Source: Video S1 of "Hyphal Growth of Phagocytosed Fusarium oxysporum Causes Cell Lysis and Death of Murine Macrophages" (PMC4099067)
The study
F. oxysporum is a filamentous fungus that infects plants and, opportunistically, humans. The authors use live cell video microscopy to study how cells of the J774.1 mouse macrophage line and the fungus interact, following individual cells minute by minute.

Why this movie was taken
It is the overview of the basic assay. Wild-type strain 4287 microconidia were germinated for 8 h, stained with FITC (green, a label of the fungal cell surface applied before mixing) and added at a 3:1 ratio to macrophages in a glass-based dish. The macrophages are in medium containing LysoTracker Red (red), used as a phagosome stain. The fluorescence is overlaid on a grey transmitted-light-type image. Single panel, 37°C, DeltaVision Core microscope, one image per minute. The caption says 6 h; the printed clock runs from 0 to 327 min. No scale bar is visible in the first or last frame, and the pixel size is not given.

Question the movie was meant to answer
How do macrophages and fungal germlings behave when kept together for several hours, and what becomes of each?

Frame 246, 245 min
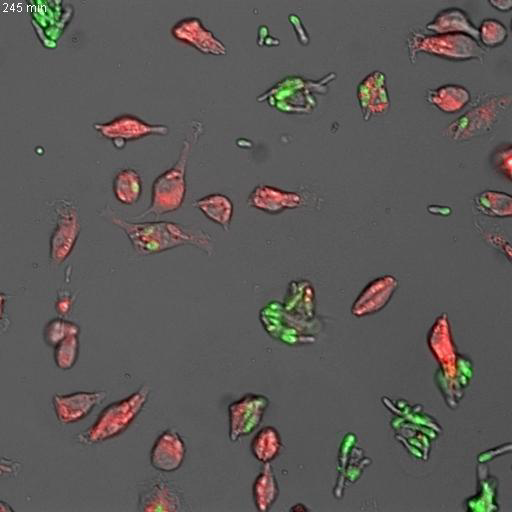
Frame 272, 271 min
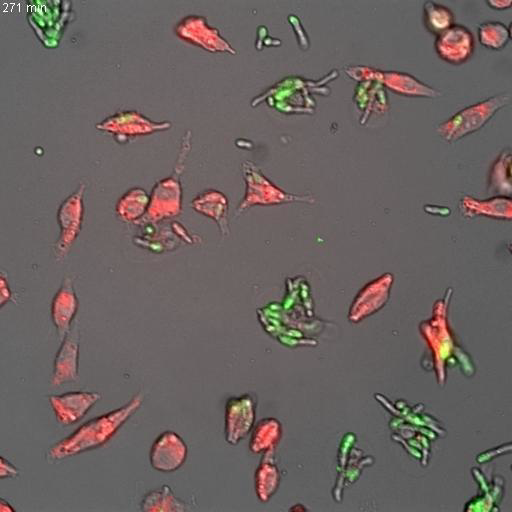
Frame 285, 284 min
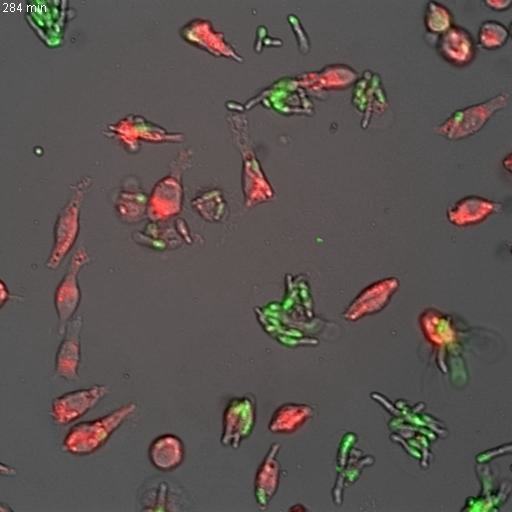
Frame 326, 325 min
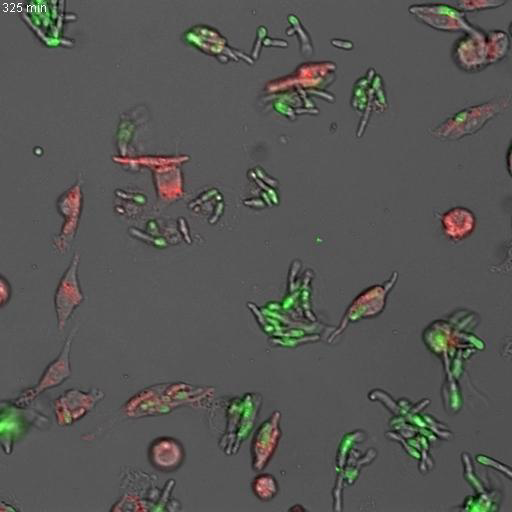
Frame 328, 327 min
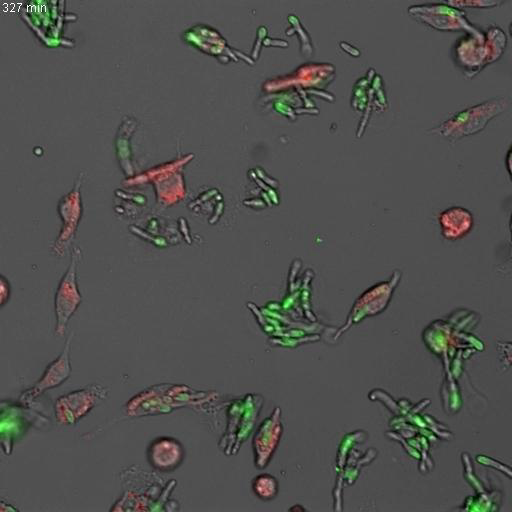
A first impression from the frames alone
A macrophage pulls fungus out of a living neighbour that appears to be its sister. Seen: a pale rod projects from one cell, the neighbour grasps it at about 293 min, and by about 308-318 min the FITC-bright part is in the recipient while the donor stays round and LysoTracker-positive. Following positions back through the sheets, both cells appear to be the daughters of the division at about 87-90 min. Inference: the rod could have been extracted from the donor, or it may have spanned the pair and been taken by one daughter. Non-lytic transfer is known for other fungi, but sister-to-sister transfer of a stiff hypha would be notable.

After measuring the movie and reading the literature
Macrophage takes fungus from its sister cell
In one filmed case, a macrophage gripped a fungal filament sticking out of its own sister cell, and over about 25 minutes the filament passed into it while the sister stayed round and stained instead of bursting, at least for the ten minutes left of the film.

What could not be tested comes first: this is one event in one sister pair, with no z-stack, no viability or membrane marker, and about ten minutes of film after the transfer. 'Living' and 'pulled' are therefore inferences.

A macrophage at the lower edge divides at frame 87-89. Its daughters separate after about 145 and can be followed to the end, so the pair are sisters. From about 190-205 a stiff unlabelled tip projects from the lower daughter; the upper one approaches or touches it several times and retreats.

At frame 280 the lower cell changes. FITC, masked until then, appears at the rear of the rod and the cell's red falls by about a third; by 287 it has rounded up. The authors use FITC loss as a sign of internalisation and report its return at lysis. No ghost forms here, so I infer that the compartment around the fungus lost acidity or opened, or that the rear became partly exposed. The donor was damaged before transfer.

Between 281 and 293 the sisters are apart and the tip is free, so the rod does not span them. The upper cell grasps the tip at 293-294. The green segment starts to move about five minutes later, passes through the neck and reaches the recipient's trailing end by 317, with one small reversal and fading. A rod tip emerges from the recipient's far side from 311, and length by eye is conserved. Donor green falls from 8,380 to 668.

The donor stays round, refractile and red, not below the frame's cell median at 328, whereas one lysing cell falls from 81,635 to 2,421 over frames 298-328 and the donor from 29,552 to 14,968. Against full health, its thresholded red area shrinks, partly because the frames dim. The late bright green in the recipient is probably its own germling: the focus jumps 26 px in one minute.

The most economical account is phagocytosis, by the nearest cell, of a hypha that had broken out of a compromised but unlysed macrophage. Donor expulsion may have helped, and a dying donor is possible. Sisterhood looks like proximity.

The paper reports capture only from killed macrophages, and a hypha shared by daughters. The same group showed Candida hyphal expulsion and sharing of a hypha between living macrophages; lateral transfer is known for Cryptococcus. What remains new is the complete passage of a visible rod out of an unlysed cell, in one case. The only independent movie, S2, shows scavenging from a dead cell. S3 and S4 are crops of this film.

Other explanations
1) Donor-driven non-lytic expulsion into a waiting neighbour, about 15% as main force. For: donor rounds before contact; C. albicans hyphae are expelled tip-first over about 40 min from J774.1 (PMC3430864). Against: green band stays put from rounding until after contact.
2) Donor dead or dying, recipient scavenging as in S2, about 10%. For: red drop, rounding, shrinking area, short follow-up. Against: no ghost or bubble, red mean not below the frame median at 328.
3) Fungus at least partly outside the donor (over, under or beside it), about 5% for entirely outside; partial exposure of the rear from 280 is plausible. Against: FITC masked until 280, the authors' criterion for internalisation. No z-stack.
4) One hypha shared since division and finally claimed by one daughter (S4 type), under 3%. Against: daughters separate after 145; free tip and gap at 281-293.
5) Focus or display scaling, under 2%. Transmitted-light image shows the rod and cells move.

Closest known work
Nearest, opened: PMC3430864 (same Aberdeen group, same J774.1/FITC/LysoTracker assay). Non-lytic, tip-first expulsion of C. albicans hyphae, <1%; and a hypha with part in one macrophage whose exposed part is engulfed by a second, later a third, macrophage, the host staying viable. Same: living phagocyte, exposed hypha seized by a neighbour. Left as new: passage of the whole visible rod out of the first cell, in Fusarium, between sisters (n=1).
PMC1976318 (opened, passages): Cryptococcus lateral transfer, J774 and human macrophages; yeast in a membrane compartment, no protruding hypha.
PMC1988836 (opened, passages): actin-dependent cell-to-cell spread of Cryptococcus; says hyphae protruding into neighbours could spread a fungus, uncertain if described.
PMC6746390 (opened, passages): neutrophil-to-macrophage conidial shuttling; cites A. fumigatus lateral transfer (PMC5114448, tried, not available).
PMC2535564 (opened, passages): infected daughters occasionally re-fuse; no transfer in passages read.
PMC8053999 (opened by keyword): Candida hypha folding; no transfer hit.
PMC9302974 (not opened, abstract): dragotcytosis as sequential exocytosis and phagocytosis.

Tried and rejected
Automatic segmentation merged the cells in contact, so fixed boxes were used; the donor box changes size at frame 296, so sums are compared only within 262-295 or within 296-328. Centroids in a check include a neighbouring green cell and are not used; only the kymograph is. Display scaling dims the late frames. The reference cell in a check is imperfect: it contacts fungus and turns greenish near the end. The late green in the recipient was first taken as the transferred segment, then rejected as discontinuous. S3 and S4 rejected as replicates. Green in a round S2 bystander at 343-359 follows contact with a dead cell's fungus or is its own germling.

